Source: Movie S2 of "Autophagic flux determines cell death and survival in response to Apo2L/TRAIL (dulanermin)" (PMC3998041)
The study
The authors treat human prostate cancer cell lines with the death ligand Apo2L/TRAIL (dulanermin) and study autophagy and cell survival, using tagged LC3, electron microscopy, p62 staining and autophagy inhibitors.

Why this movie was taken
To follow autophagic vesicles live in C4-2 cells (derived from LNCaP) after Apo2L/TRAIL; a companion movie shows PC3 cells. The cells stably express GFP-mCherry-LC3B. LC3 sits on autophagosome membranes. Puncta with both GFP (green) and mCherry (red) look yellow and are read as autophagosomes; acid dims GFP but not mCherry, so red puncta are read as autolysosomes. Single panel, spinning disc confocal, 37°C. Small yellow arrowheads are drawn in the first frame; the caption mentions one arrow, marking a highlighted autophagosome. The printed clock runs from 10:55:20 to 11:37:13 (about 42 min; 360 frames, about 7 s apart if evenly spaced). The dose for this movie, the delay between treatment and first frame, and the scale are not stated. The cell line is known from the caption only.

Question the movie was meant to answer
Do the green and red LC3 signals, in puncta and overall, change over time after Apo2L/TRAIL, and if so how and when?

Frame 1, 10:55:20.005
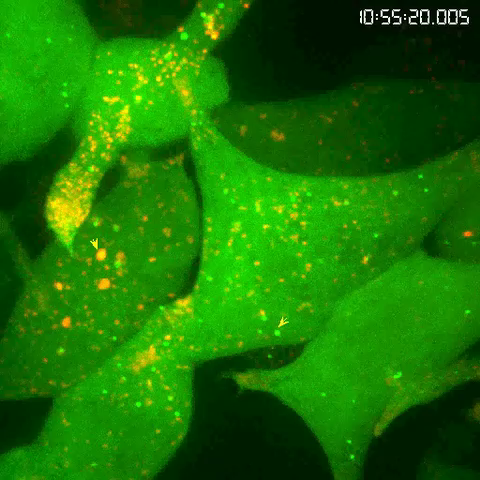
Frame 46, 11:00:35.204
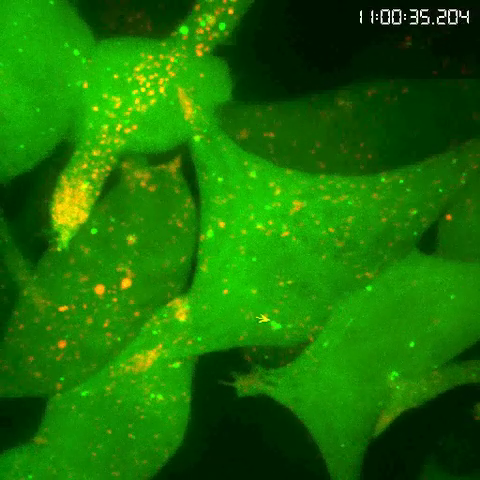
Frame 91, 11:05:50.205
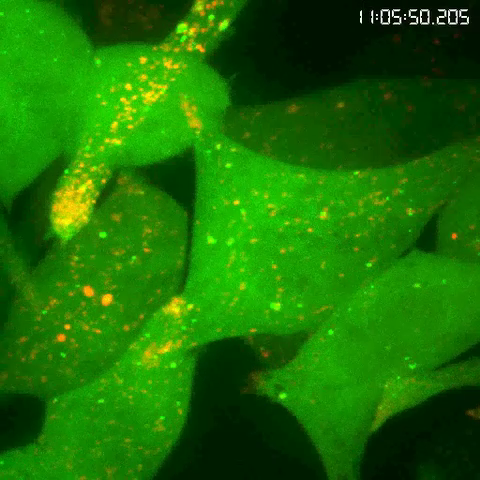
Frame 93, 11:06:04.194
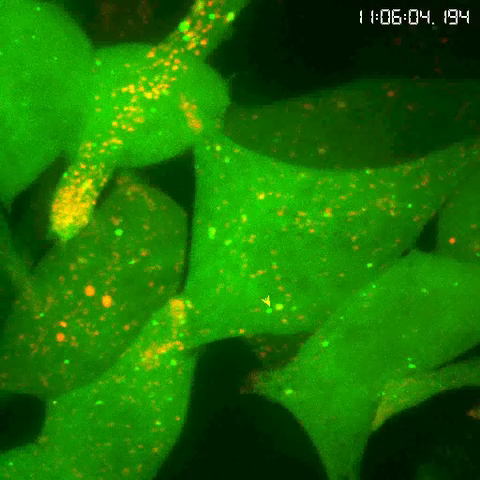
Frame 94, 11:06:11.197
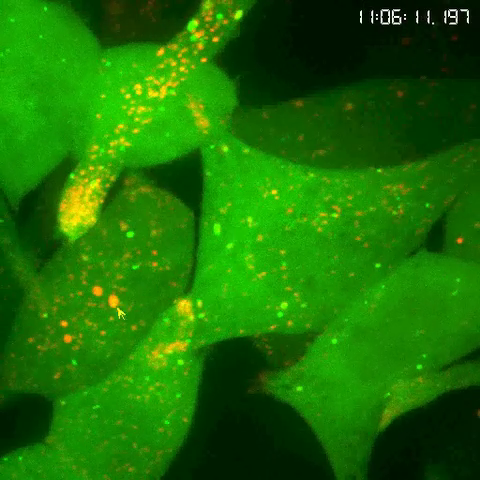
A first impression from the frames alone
The tandem colour code may be shifted one step: GFP-dominant puncta match the neutral cytosol, so many dual-signal puncta may already be partly acidified. Seen: cytosolic LC3 is GFP-dominated throughout. Some puncta share that balance, while most small puncta carry relatively more mCherry. Known: both tags are on one protein, and a neutral autophagosome recruits LC3 from the cytosol, so it should start with the cytosol's GFP:mCherry ratio. Inference: the GFP-dominant puncta, which the two-class scheme does not cover, could be the young autophagosomes, and the dual-signal ones could already have lost some GFP. The abundant dual-signal population would then not show a pre-fusion pool. Display scaling, GFP saturation or slowly maturing mCherry could also contribute.

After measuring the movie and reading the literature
Most yellow dots are red dots under haze
After subtracting the green glow of the surrounding cell fluid, about three quarters of the LC3 dots counted in this one movie are almost purely red rather than truly yellow, while a smaller set of green dots is close to the cell fluid's own colour balance; whether acid causes the difference was not tested.

Acidification could not be tested: there is no pH clamp, lysosome marker, bleed-through control or raw data, and no companion movie. What follows is a colour measurement on one exported movie.

The first reader saw a green-dominated cytosol, some puncta sharing its balance, and most small puncta carrying more red. That holds overall. Of 7,573 puncta-sightings in 30 frames, 5,732 have a local excess that is almost all red, 784 are intermediate and 1,057 mainly green. It is not uniform: red puncta are the majority in 5 of 7 boxed cells, but only 13% and 23% in the other two.

The firm result changes the reader's inference. Both tags sit on one protein, so a neutral vesicle should show the cytosol's balance. The red class holds about 3% of the green expected on that standard, and 0-7% across plausible black levels. Neutral spots injected into the real frames were essentially never called red. At red puncta, 96% of the green comes from surrounding cytosol. These puncta are therefore not partly acidified dual vesicles; they are nearly red-only and look yellow through haze. Partial loss could apply only to the intermediate tenth, of which about 77 of 784 are expected from random overlap and more could be touching pairs.

The match of green puncta to cytosol is looser. The peak lies near cytosol in 6 of 7 cells, but without a ratio cut only a third of green-detected puncta fall within 0.1 of their own cytosol, the match does not follow differences between cells, and its value moves from 61% to 199% with the assumed background. Green puncta as young vesicles remains an inference. Brightening green tracks keep their balance, and chloroquine in fixed C4-2 cells gives green and yellow vesicles. Yet only 4 of 84 green-start tracks became mainly red, and in shifting tracks red rose more than green fell, which suits overlap or mixing as well as quenching. Aggregates are not excluded.

The paper's highlighted 'autophagosome' (Fig. 3A) does lose green by 21 min, as plotted in Fig. 3C, but it starts with only about 5% of cytosol-ratio green (red saturated, possible identity swap). The paper's main contrast stands: Fig. 3F already counts more red than yellow puncta in untreated C4-2.

Known work already warns that EGFP persists near pH 6 (PMC4207750) and that colour and LAMP1 disagree (PMC8732932). In a limited search I found no cytosol-normalised version. This is a useful correction to reading one movie, not a new principle.

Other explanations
1. Display scaling or clipped black level. Could spoil the green match (61-199%) but not the red class (0-6.7%). Spoils the exact green match: 45%; explains the red class: under 5%.

2. GFP bleed-through supplies red in cytosol and green puncta. As sole source disfavoured: cytosolic R/G ranges 0.137-0.255 between cells and rises as green fades while red does not; out-of-focus red and black level could contribute to that. If true, cytosol would really hold less mCherry, the expected green per red would be higher, and the red class would look still more depleted; but green puncta matching cytosol would then say little. 30%.

3. Slow mCherry maturation. In a stable line the cytosol shares the lag. 10%, untested.

4. Motion between sequential channels splits dual puncta. Zero shift and no excess red/green neighbours (0.4% v 7.1% within 4 px, partly forced by 3 px de-duplication). 5%.

5. Middle class is overlap of red and green vesicles. Random coincidence predicts about 77 of 784; touching or fused pairs are not random and would add more. Stable middle tracks lasting 57 and 96 frames exist. 40%.

6. Green-only dots are GFP-LC3 aggregates, not vesicles. Persistent, mostly non-converting green dots fit this too. Untested, 20%.

7. Red-class puncta are old lysosomes or lipofuscin-like material storing mCherry rather than recent autolysosomes. Compatible with near-zero GFP; untested, 35% for a substantial part.

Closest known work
Nearest: PMC8732932 (opened). Tandem RFP-GFP-LC3 with LAMP1 in HEK293T: most LC3/LAMP1-positive vesicles were still neutral and many acidic ones lacked LAMP1. Same: colour does not map simply onto pre- and post-fusion. Differs: no cytosol-ratio standard; its mismatch concerns fused vesicles that stay green.

PMC4207750 (opened): EGFP in tandem LC3 still glows near pH 6, so GFP-positive puncta partly include autolysosomes. Same as the reader's general point. Differs: no haze correction and no cytosol-matched class.

PMC9794774 (search listing only, a check, not opened): FLIP test for closed autophagic compartments. PMC7996087 (guidelines): not available.

Left as new: only the measurement in this movie, that most apparent yellow is cytosolic haze and the highlighted object starts nearly red. The general caution is known.

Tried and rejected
- Chroma compression as the source of the classes: rejected by simulation and injection.
- Misregistration or motion splitting: not supported.
- Saturation as the source of green puncta: peaks persist without it.
- Pure bleed-through: disfavoured, not excluded.
- Tight match of green puncta to local cytosol: NOT supported (33.5% within 0.1; rho 0.08 per punctum, 0.29 over 7 cells).
- Red majority in every cell: rejected, 5 of 7.
- Green-to-red conversion by tracking: not shown (4 of 84).
- Middle class as purely random overlap: rejected, about 77 of 784 expected.

